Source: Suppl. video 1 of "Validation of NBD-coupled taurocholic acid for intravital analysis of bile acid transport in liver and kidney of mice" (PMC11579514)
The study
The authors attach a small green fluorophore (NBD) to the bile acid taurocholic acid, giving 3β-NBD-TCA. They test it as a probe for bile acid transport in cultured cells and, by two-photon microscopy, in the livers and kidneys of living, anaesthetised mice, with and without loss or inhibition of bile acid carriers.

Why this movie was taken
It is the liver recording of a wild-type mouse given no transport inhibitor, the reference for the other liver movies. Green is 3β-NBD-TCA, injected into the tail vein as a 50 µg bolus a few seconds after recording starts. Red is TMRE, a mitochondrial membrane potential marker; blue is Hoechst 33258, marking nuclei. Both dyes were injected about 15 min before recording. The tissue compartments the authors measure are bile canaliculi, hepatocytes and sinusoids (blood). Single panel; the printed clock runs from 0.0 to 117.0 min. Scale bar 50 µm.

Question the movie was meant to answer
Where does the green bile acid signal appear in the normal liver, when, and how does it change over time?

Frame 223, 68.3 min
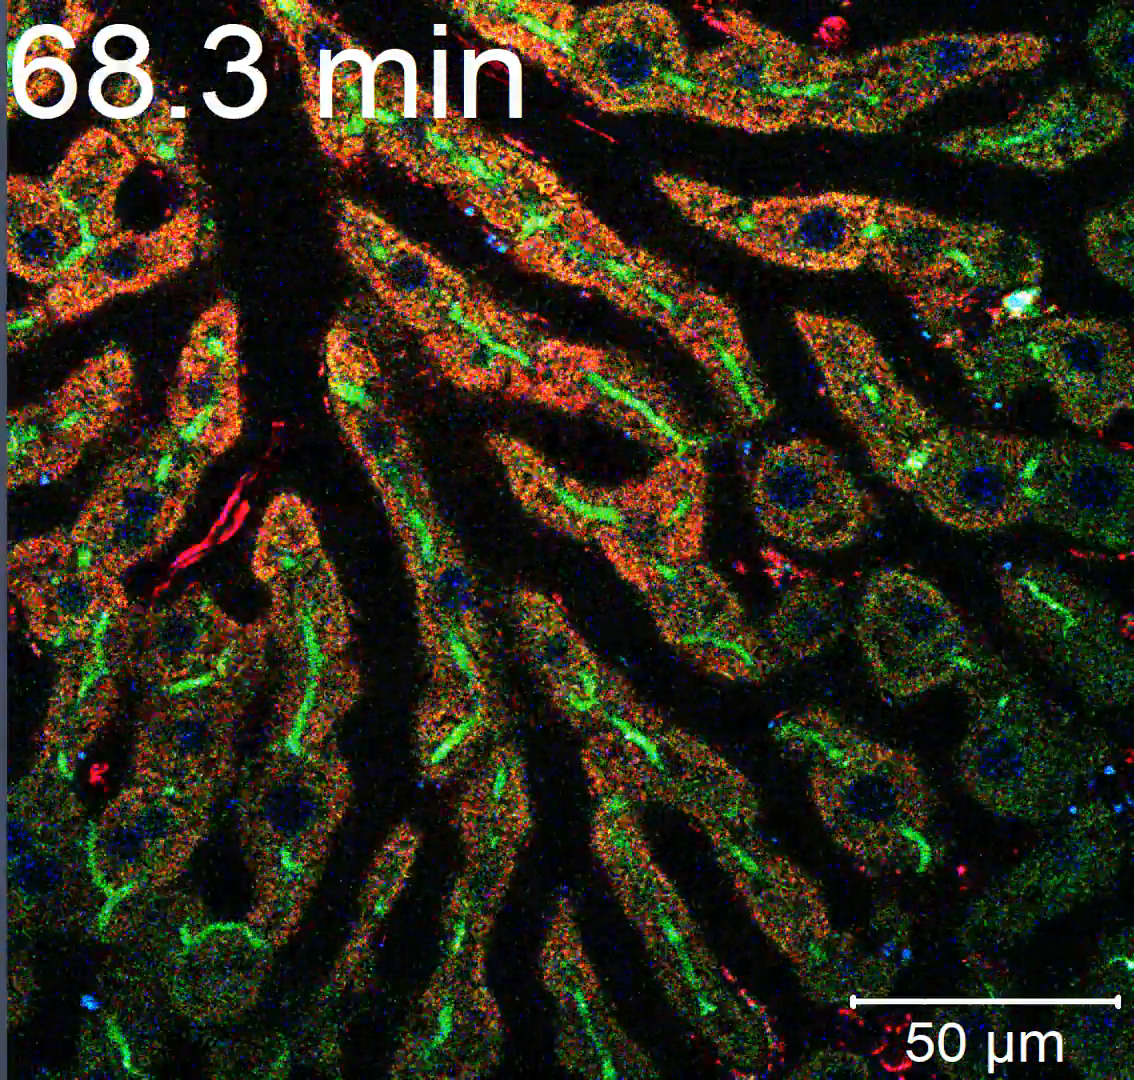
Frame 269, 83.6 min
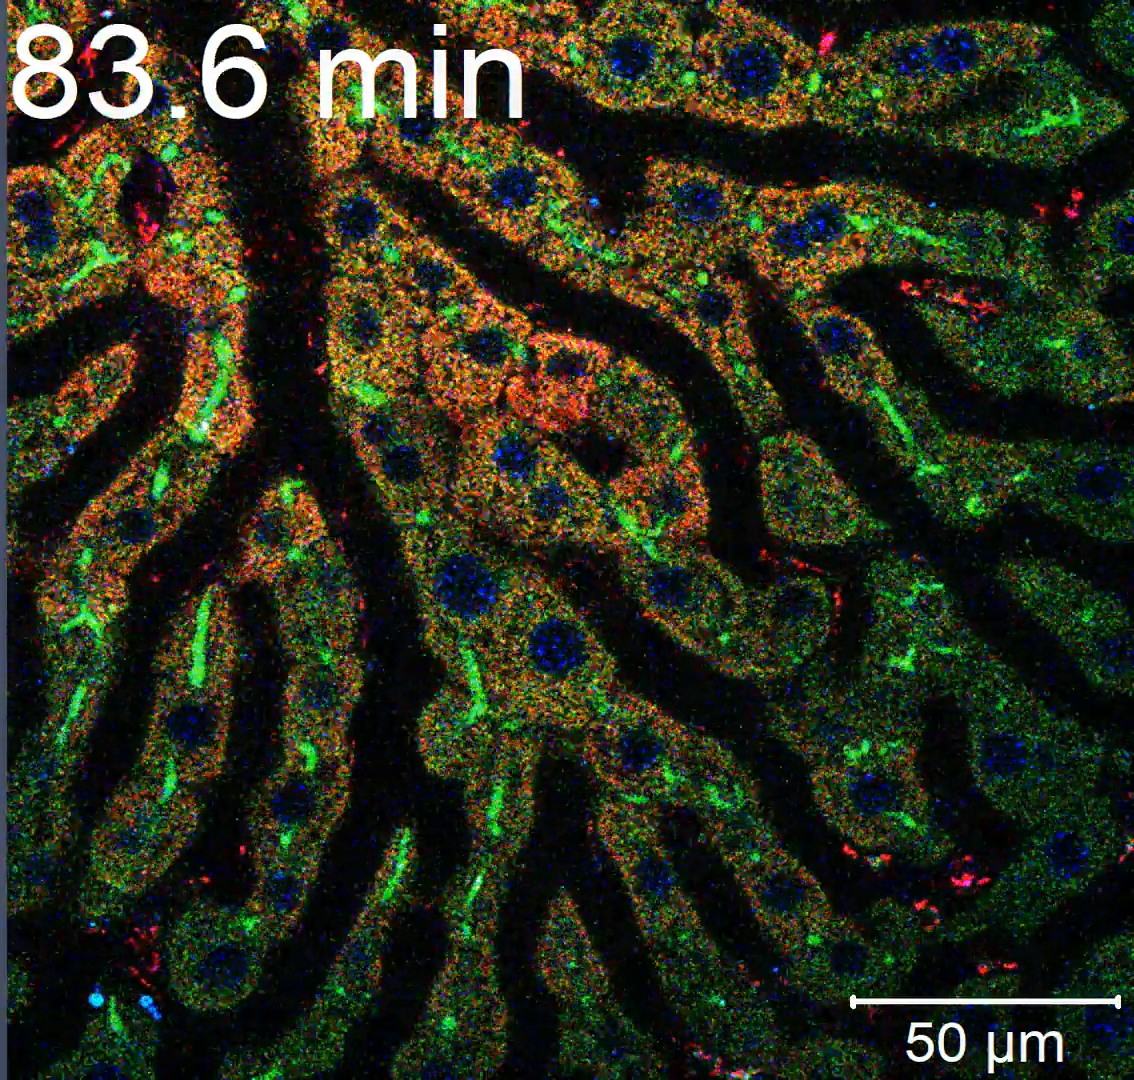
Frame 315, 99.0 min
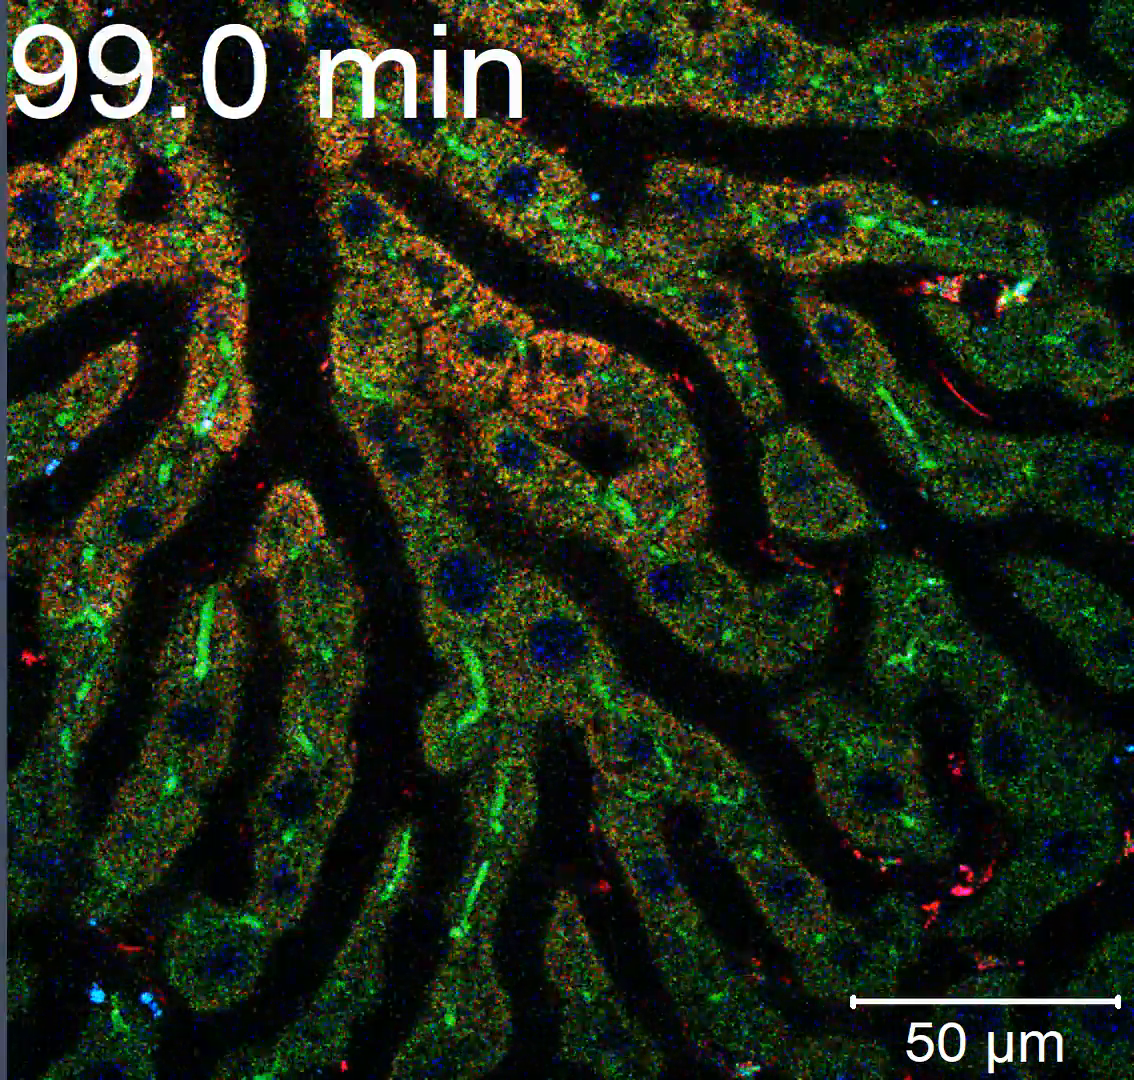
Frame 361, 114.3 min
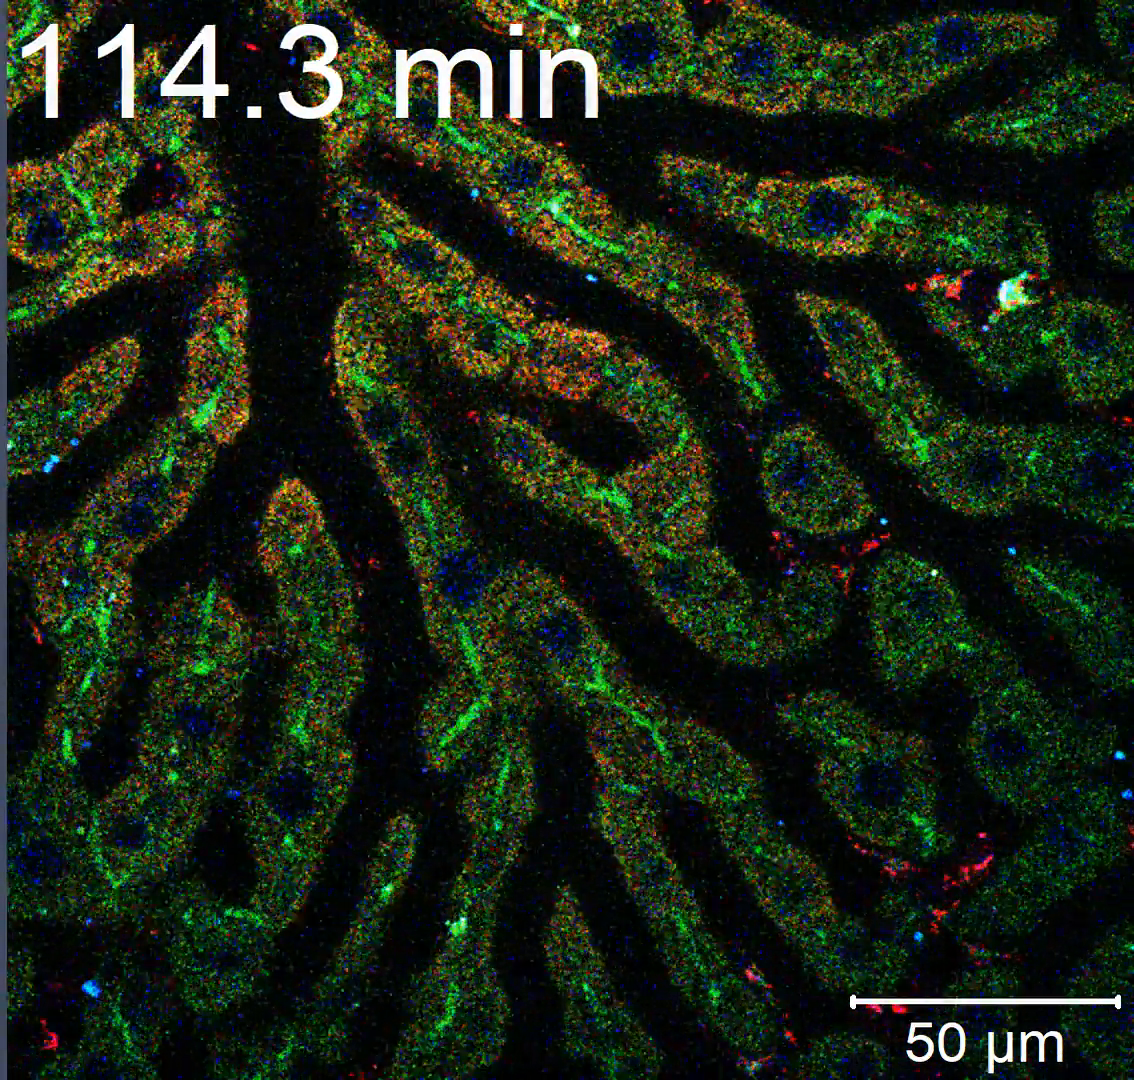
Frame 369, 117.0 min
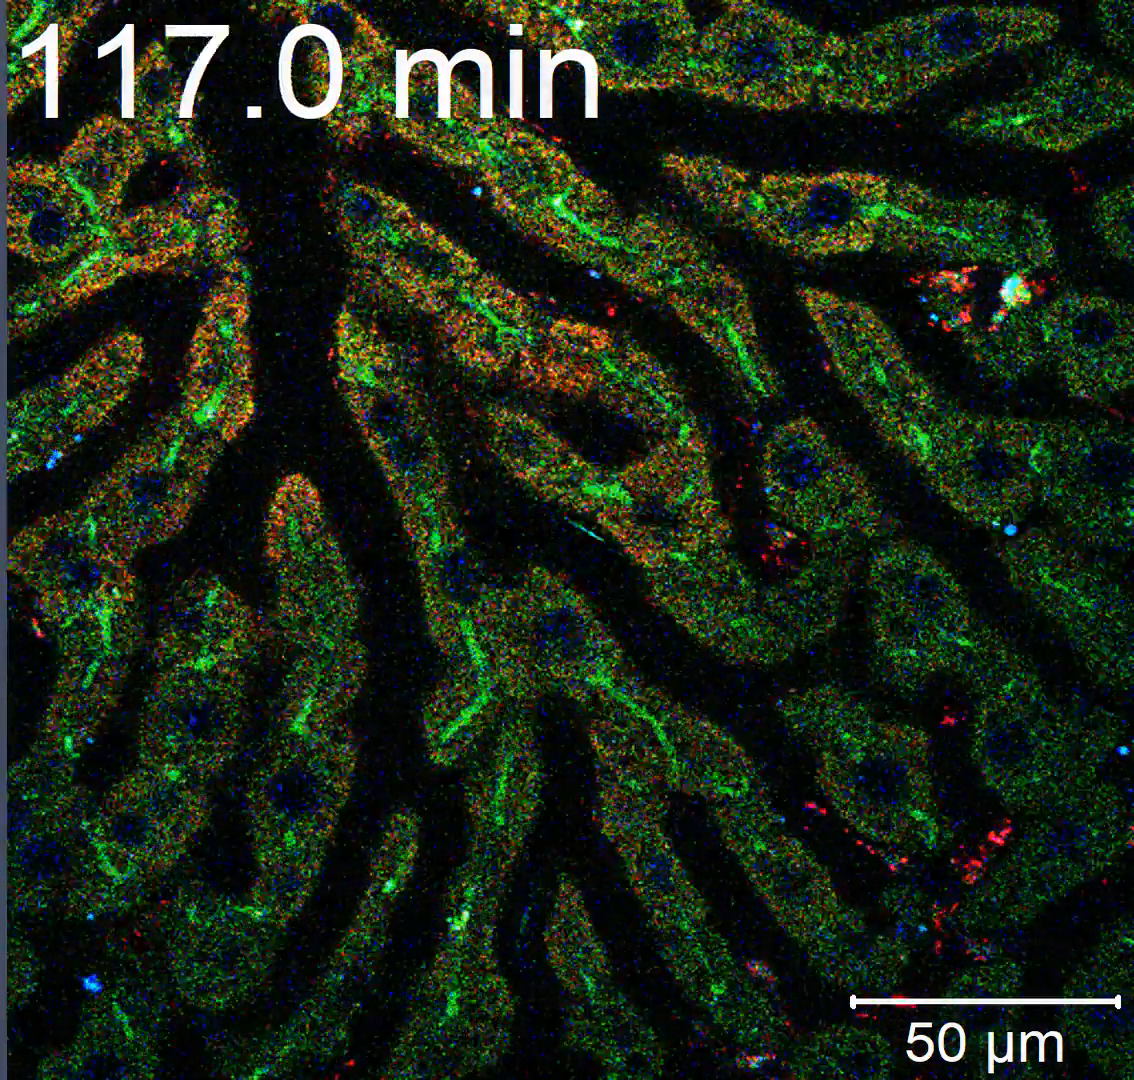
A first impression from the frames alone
Hepatocytes lose TMRE cell by cell, with sharp steps between neighbours, on top of the lobular gradient. Frames: in the late planes one or two hepatocytes of the central plate stay clearly richer in TMRE than cells touching them (e.g. frames 232, 316, 337). By frame 200 the hepatocyte above the stub is still TMRE-rich while the binucleate cell below it has faded, although both border the wide channel. The central cells already look relatively TMRE-rich at frames 43-64. Knowledge: TMRE depends on plasma and mitochondrial membrane potential, mitochondrial mass and efflux pumps. Inference: distance from inflow, depth or uniform bleaching would give smooth gradients, so a cell-autonomous difference (P-glycoprotein level, ploidy, mitochondrial mass or potential) probably sets the rate of loss. A lower probe load in those cells could add to the apparent difference.

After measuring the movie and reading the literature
Neighbouring liver cells hold mitochondrial dye differently
In a living mouse liver, some touching liver cells differ more than two-fold in how much mitochondrial dye they still hold after an hour and a half, sometimes with a sharp change at the cell border, but in only one of five pairs checked is a slower loss, rather than a different amount, firmly shown.

What could not be tested comes first: there are no z-stacks, mitochondrial-mass stain, efflux inhibitor or bleaching control, and the pairs were chosen by eye. Cause is therefore open.

Registered averages show single hepatocytes that stay red against touching cells. In 3 of 5 pairs the late red ratio is well above the green ratio: 2.28 against 1.03 for the cell above the looped blood space and its right neighbour, 2.86 against 1.30 for the tip cell of the left plate, 2.42 against 1.31 for a third pair. For the first, depth cannot explain the step. Two of five borders are sharp, falling within about 3.4 µm; two others are gradual and one shows no clear step. The first reader's stub example is 1.9 times redder but also 1.6 times greener, so it is mostly not TMRE-specific. The observation is partly confirmed.

Does loss run at different rates, or do cells hold different amounts? Red is heavily clipped early. In the later, nearly unclipped frames 2 of 5 pairs differ in rate: 0.0100 against 0.0186 per min for the tip cell, and 0.0136 against 0.0191 for the central cell and its left neighbour. The second is weakened by residual clipping, a plane change and an irregular ratio. Three pairs show no rate difference, one leaning the wrong way. A clipping control shows that ratio growth in the central/right pair lies within estimator bias, whereas growth in the tip pair does not. So rate is firm in one pair; elsewhere a different amount suffices.

Two of three other liver movies show similar bright single cells. In the four pairs picked there, ratios rise to 1.9-2.5. But these cells are also 1.3-1.5 times greener and brighter in blue, remain partly clipped, and the bias was not calibrated. Both movies are OatpKO; in the other wild-type movie steps look faint and were not measured. Video 4, with hepatocyte probe uptake largely blocked, suggests that the bile acid probe is not required.

Mitochondrial mass, potential, efflux or local bleaching could each contribute; nothing favours P-glycoprotein.

The paper uses TMRE for morphology and in liver quantifies green only. The nearest opened paper shows adjacent hepatocytes with opposite dye staining after ethanol; another shows zonal TMRE. What remains new is a graded neighbour difference without a toxic challenge, with a slower loss in at least one pair, not found in a limited search. Real, but modest.

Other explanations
1) Depth or section: rejected as whole cause for A/R (green 1.03); may contribute to T/T2 and B/D (green 1.3) and could account for most of S/BN (green 1.63). Green is an imperfect control: in Suppl. video 4 it is already 108 vs 80 before the bolus, so it is not pure probe; blue falls in parallel with red there and is not independent. About 0.1. 
2) Different initial load only: fits B/D, S/BN and A/R, whose late rates do not differ; does not fit T/T2. About 0.3 as the whole explanation. 
3) Clipping: the late steps are nearly unclipped, but early ratios are uncertain. Control: late data multiplied 6-fold and clipped gives A/R 1.76 instead of 2.13 and T/T2 2.87 instead of 3.11, so A/R growth (about 1.8 to 2.1-2.2) is within bias and T/T2 growth is not. 
4) Focal-plane change: template match falls to 0.62-0.93 for frames 84-130; it may contaminate A/L and A/S. 
5) NBD bleed-through: adds red to faded cells, so shrinks the steps; does not create them. 
6) Photobleaching: could drive the overall fall; equal fractional bleaching does not fit T/T2, cell-dependent bleaching is not excluded. 
7) All-or-nothing depolarisation: traces decline gradually, with dips shared by several cells; unlikely, about 0.05, not formally tested. 
8) Bile acid probe overlap: unlikely, since A and R have equal late green and the mosaic persists in Suppl. video 4, where hepatocyte uptake is largely blocked.

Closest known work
Nearest, PMC3950152 (passages opened): intravital Rh123/TMRM in mice; after ethanol, individual hepatocytes lose dye all-or-nothing and adjacent cells often show opposite staining; saline mice were punctate in virtually every hepatocyte; cyclosporin A, an MDR inhibitor, had no effect on Rh123 after ethanol. Same: cell-by-cell dye mosaic in living mouse liver. Left as new: graded differences between neighbours without ethanol, followed over 2 h, with slower loss firmly in one pair. PMC10902380 (passages opened): intravital TMRE, higher in periportal cells; zonal line scans, no neighbour steps or loss rates in the passages read. PMC8353720 (passages opened): normal hepatocytes differ individually in NAD(P)H fluorescence lifetime; no TMRE in the passages read. PMC13470166 and PMC13100898 (not opened, abstract openings only): differences between ploidy classes.

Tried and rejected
Registration failed once on a library argument. A first measurement of videos 3 and 4 gave no output and was rerun on sampled frames. The apparent A/S reversal (0.79 early, 1.6 late) was dropped: early values are extrapolated from heavily clipped pixels, and planes differ. A/R ratio growth was dropped as evidence for a rate difference after the clipping control. The stub pair was dropped as a TMRE-specific step. Ploidy: by eye, large-nucleus region E and binucleate BN fade, A with one visible nucleus is retained; no nuclei were measured. Zone identity (periportal or pericentral) was not established.

